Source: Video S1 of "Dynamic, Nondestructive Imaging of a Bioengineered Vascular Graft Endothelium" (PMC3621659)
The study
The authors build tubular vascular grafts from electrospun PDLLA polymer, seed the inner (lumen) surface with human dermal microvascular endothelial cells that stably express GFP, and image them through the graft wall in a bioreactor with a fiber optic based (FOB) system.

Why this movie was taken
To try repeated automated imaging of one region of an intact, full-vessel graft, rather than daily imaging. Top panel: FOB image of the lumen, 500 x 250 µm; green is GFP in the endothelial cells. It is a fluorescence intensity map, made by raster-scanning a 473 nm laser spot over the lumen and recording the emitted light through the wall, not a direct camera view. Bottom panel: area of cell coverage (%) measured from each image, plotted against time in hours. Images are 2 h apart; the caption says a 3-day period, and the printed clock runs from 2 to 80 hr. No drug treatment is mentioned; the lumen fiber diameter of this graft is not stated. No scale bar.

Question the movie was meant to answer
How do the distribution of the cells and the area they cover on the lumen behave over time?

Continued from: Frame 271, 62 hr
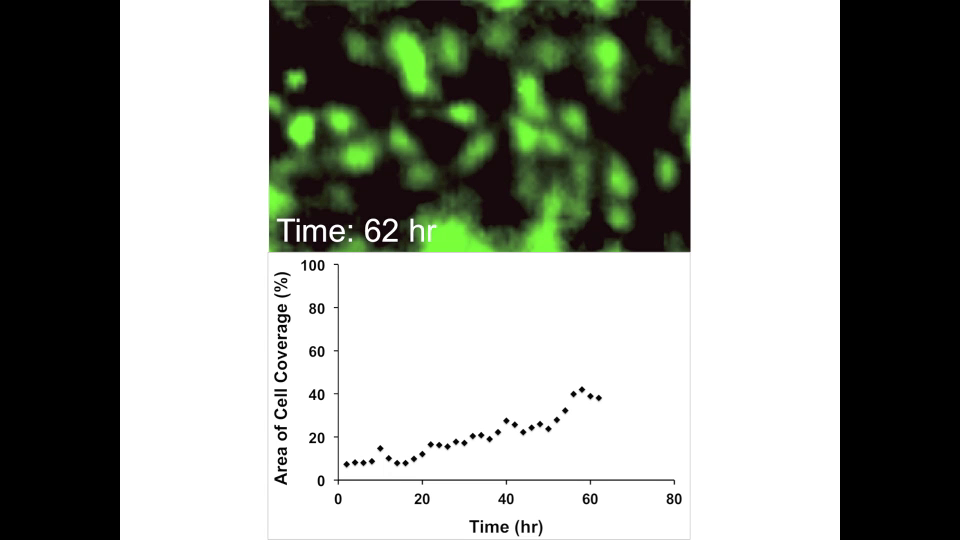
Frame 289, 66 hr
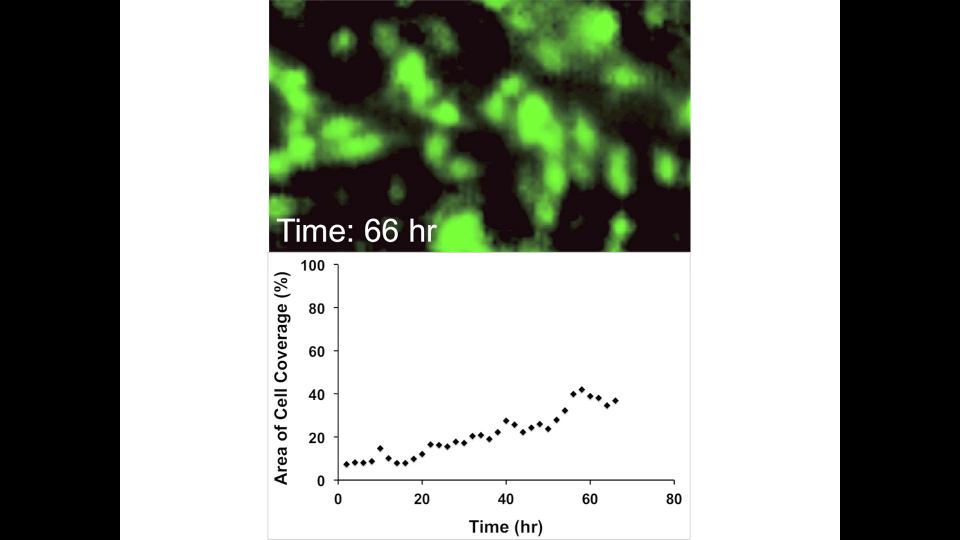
The endothelial cells reconnect into longer strands and, in the scans, cover somewhat more of the lumen, even though plotted coverage dips from about 38% to 35% at 64 hr and recovers only to about 37%. Between 62 and 66 hr the GFP-lit area grows by roughly a seventh to a third, depending on how faint a signal is counted, so the plotted dip is probably not a loss of cells.

Compact cells at one side gather into a wedge by 64 hr, then form a branched band whose arm points into mid-patch. Dim signal nearly bridges it to a new chain there, made as the mid-patch ring breaks open and its cells, or their neighbours, line up from the upper group toward the lower mass. The lobed cluster becomes a column reaching the lower border at 64 hr, then thickens above and pulls clear of the border by 66 hr, perhaps by contraction. Haze spreads between the upper cells, from thin lamellae or a focus change.

On the opposite side, a few compact cells hardly move over 4 h. One of them, if it is the same cell throughout, has kept within about 10 µm of its place since 42 hr. Motility therefore differs between cells, perhaps through firmer adhesion or local crowding, and this steady cell argues against graft drift.

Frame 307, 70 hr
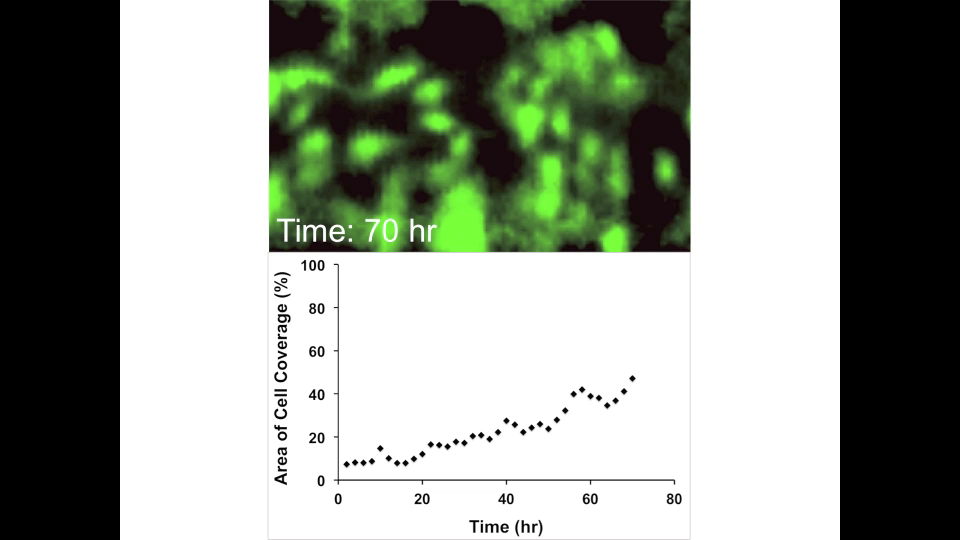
The endothelial cells resume filling the patch: plotted coverage recovers to about 41% at 68 hr and reaches a new high of 47% at 70 hr. The scans place nearly all of the gain in the last 2 h, and most of it in the lower half. By 70 hr dim signal fills much of the bare lower area and joins many bright bodies, while compact groups open up: the side band breaks into separate cells, and the bright upper group broadens into an uneven arch. Flattening lamellae probably add most of the area. Blur could contribute, but several gaps stay dark, arguing against a uniform background rise.

The oblique mid-patch chain reaches the lower mass by 68 hr and is still linked there at 70 hr, even as its upper cell turns and stretches sideways. The lower mass extends inward to about 80 µm, probably through arrivals or piling up. A faint body beside it enlarges into a column, perhaps one cell spreading or coming into focus. One steady cell remains alone in bare polymer, so the sheet is still incomplete.

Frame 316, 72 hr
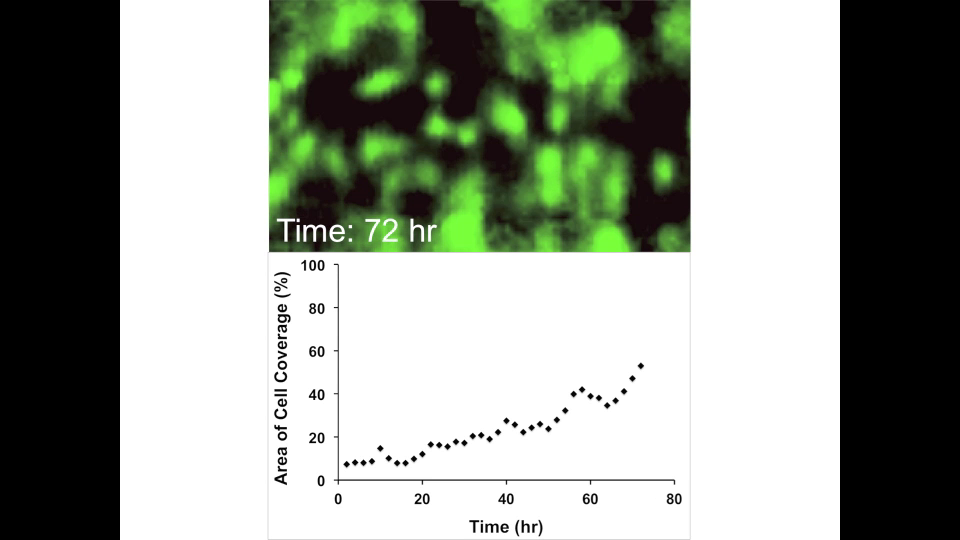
The endothelial cells cover more than half of the patch for the first time, about 53% against 47% at 70 hr, and most of the visible gain lies along the upper border. Cells and dim signal there now fill formerly bare polymer and curve around a dim pocket, probably through arrivals from outside plus lamellar spreading. Further signal appears at both corners beside the steady cell, which has still barely moved, so drift of the graft is again unlikely.

Inside the patch, cells are also letting go. The chain loses its clear link to the lower mass as its two lower cells draw together, and the bare gap around a nearby elongated cell sharpens. Lamellae have probably retracted there; this local loss alongside border gain argues against a uniform focus change. The uneven upper arch gathers into a bright mass about 65 µm wide, while a bright cell below it moves roughly 25 µm away. Coverage is therefore rising before contacts become stable.

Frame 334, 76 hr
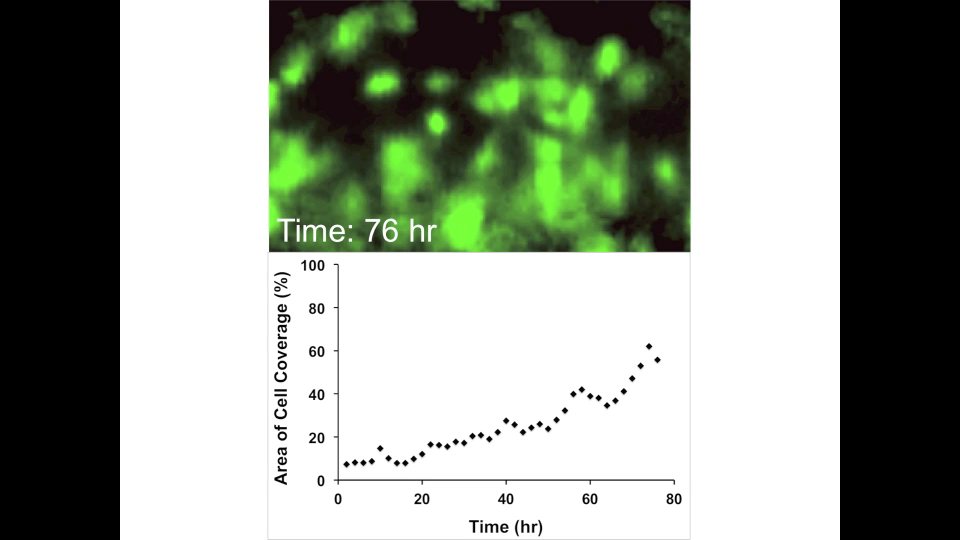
The endothelial cells bring the lower half of the patch close to continuous cover while the upper border opens again. Plotted coverage climbs from about 53% to a new high of 62% at 74 hr, then drops to about 56%, but the total GFP-lit area in the scans stays nearly level, because loss above offsets gain below. The lit share of the lower half rises from about 64% to 78%, whereas that of the uppermost quarter falls from about 68% to 30%. Dim signal fills most of the bare pockets between the lower cells by 74 hr and largely remains at 76 hr, probably from lamellae spreading between thicker bodies. The upper-border gain I noted at 72 hr thins through retraction or cells leaving. A tilt or focus shift across the field could exaggerate this contrast.

The bright upper mass stretches into an oblique band about 90 µm long, then separates into an upper compact cell and a lower group with a spindle-shaped cell. One lower chain cell appears to join the bright cell beside it, while its former partner ends as an isolated, rounded body. Contacts still turn over, and near-continuous signal does not prove that mature junctions have formed.

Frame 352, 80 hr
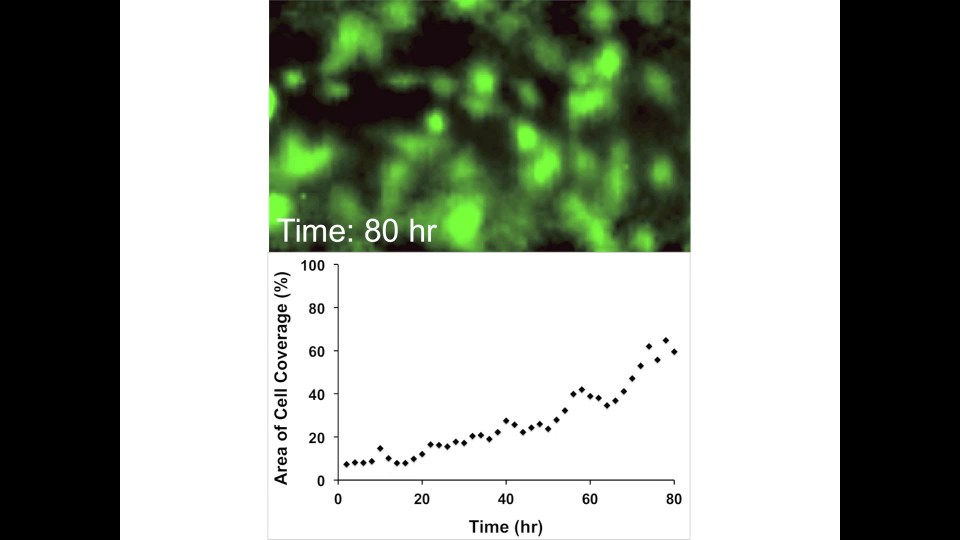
The endothelial cells end the movie as a crowded, mostly connected layer that is still rearranging, with plotted coverage swinging from about 56% to a peak of 65% at 78 hr and back to 60%. Cells and dim signal refill much of the upper border by 78 hr, probably through re-entry and spreading lamellae. Because coverage has alternated up and down since 74 hr, focus or thresholding may explain part of these swings.

Many cells still trade places under crowding. The tall lower column tilts, then resolves into two bodies by 80 hr, while a broad neighbour thins into a dim arch. A compact upper cell stretches into a faint spindle. The isolated rounded body hardly moves over 4 h, too long for typical mitosis; it may be poorly spread or dying. The steady cell near one side, if it is the same one, has kept its place for about 38 h, since 42 hr, and is still fluorescent, so it has probably not lysed.

A bare gap more than 150 µm long persists. Plotted coverage has risen about eightfold from 7%, and the GFP-lit area about five- to sevenfold, unevenly and without forming a complete sheet; how much division contributed remains unknown.

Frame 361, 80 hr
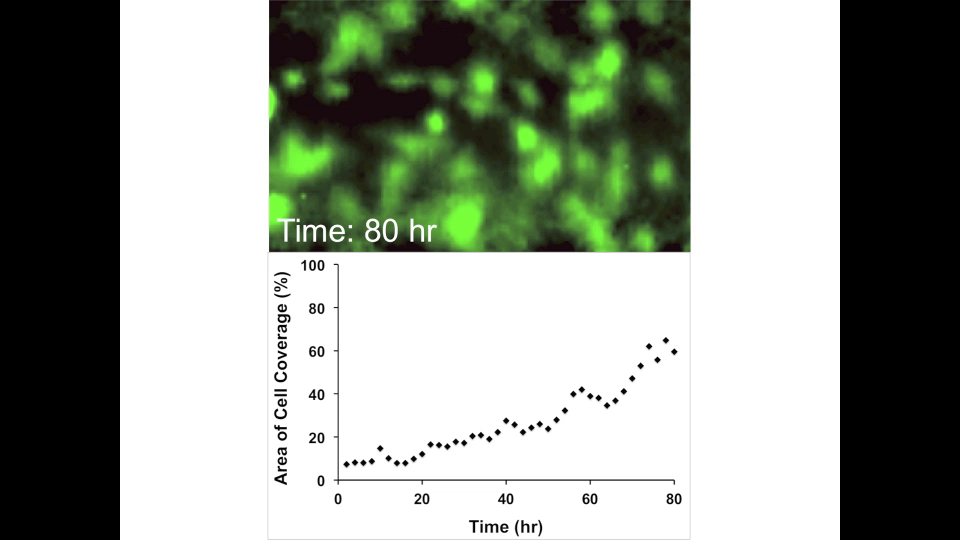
The endothelial cells show no further change here because no biological time has passed: the clock still reads 80 hr, every cell body and bare gap is the same, and coverage gains no point beyond about 60%. This is the last scan held on screen, so the stillness does not mean that the cells have settled or formed stable junctions. They were still rearranging between 78 and 80 hr.

The full plot puts the late swings in context. Its rise steepens after about 64 hr, from roughly 35% to 60–65%, and the last few points scatter without showing a clear plateau. The scans themselves suggest two main gains, at 50–54 hr and 66–72 hr, after which the moderately bright GFP-lit area changes little while the faintest signal still spreads. The cells may therefore be levelling off, but 8 h is too short to tell. Arrivals, spreading and possibly division could all feed the rise, but the movie ends before showing whether the remaining gaps close.

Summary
Endothelial cells line a bare polymer lumen by gripping adsorbed proteins, crawling, spreading, dividing and joining neighbours; the movie directly shows mainly the crawling and regrouping. At 2 hr, scattered GFP-expressing islands cover about 7% of the patch. Until about 16 hr the cells gather and scatter with no lasting gain; a plotted 15% at 10 hr is not matched by more visible cells. From 18 hr cells enter across the borders, and plotted coverage reaches about 20% by 32 hr and 27% at 40 hr, then stays near 22–26% until 50 hr. Chains and clusters form and break within hours throughout, although one compact cell keeps its place from 42 to 80 hr. From 52 hr dim signal, perhaps thin lamellae, joins the bright bodies into an open mesh. Plotted coverage reaches about 42% at 58 hr, dips to 35% at 64 hr, peaks at 65% at 78 hr and ends at 60%. By 80 hr the cells form a crowded, mostly connected layer with bare gaps, still rearranging.

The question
The movie answers it partly. Distribution is clear: separate islands (2 hr) become shifting groups (36 and 50 hr), an open mesh (58 and 70 hr), then a crowded, incomplete layer (80 hr). Most groups do not keep their arrangement. The overall rise in covered area is also clear, about eightfold in the plot and five- to sevenfold in the displayed signal. Single plotted points are less secure: the jumps at 10, 40 and 74 hr and the dip at 64 hr are not matched by the GFP-lit area in the scans, whereas the scans swing more than the plot at 48–50 hr. In the scans the main gains fall at 50–54 and 66–72 hr, with little change in moderately bright area afterwards. How the plotted values were thresholded is not shown, and display scaling may differ from the measured data. The causes remain open, because 2 h gaps and blur hide division, cell identity and junctions, and cells cross the borders. One patch cannot represent the whole graft.

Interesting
1. Cell contacts keep failing even as coverage rises; the mid-patch column of 46 hr is gone by 50 hr. Junctions may mature slowly on this scaffold; in another study, cultured HUVECs formed a complete monolayer by about 60 h while their junctions were still immature (PMC13137838). I am confident about the turnover, unsure of the cause. Imaging tagged VE-cadherin every few minutes, with and without junction-blocking antibody, would test it.

2. Some cells hardly move while neighbours crawl. One compact cell stays within about 10 µm of the same place for about 38 h (42–80 hr) and remains fluorescent, so it has probably not lysed; it may adhere more firmly, be senescent or be poorly viable. Its fixed place also shows that the same region was rescanned without large drift. I am fairly confident about the difference, though identity is inferred. Tracking with a death dye, then staining focal adhesions and senescence markers, would separate these.

3. Dim signal between bright bodies spreads after about 52 hr, and a five- to eightfold rise over 78 h would fit a doubling time of roughly 26–34 h if proliferation alone drove it. Flattening, immigration and haze are alternatives, so my confidence is low. A nuclear reporter, EdU labelling, a mitotic inhibitor and a wider field imaged at several depths would separate them.

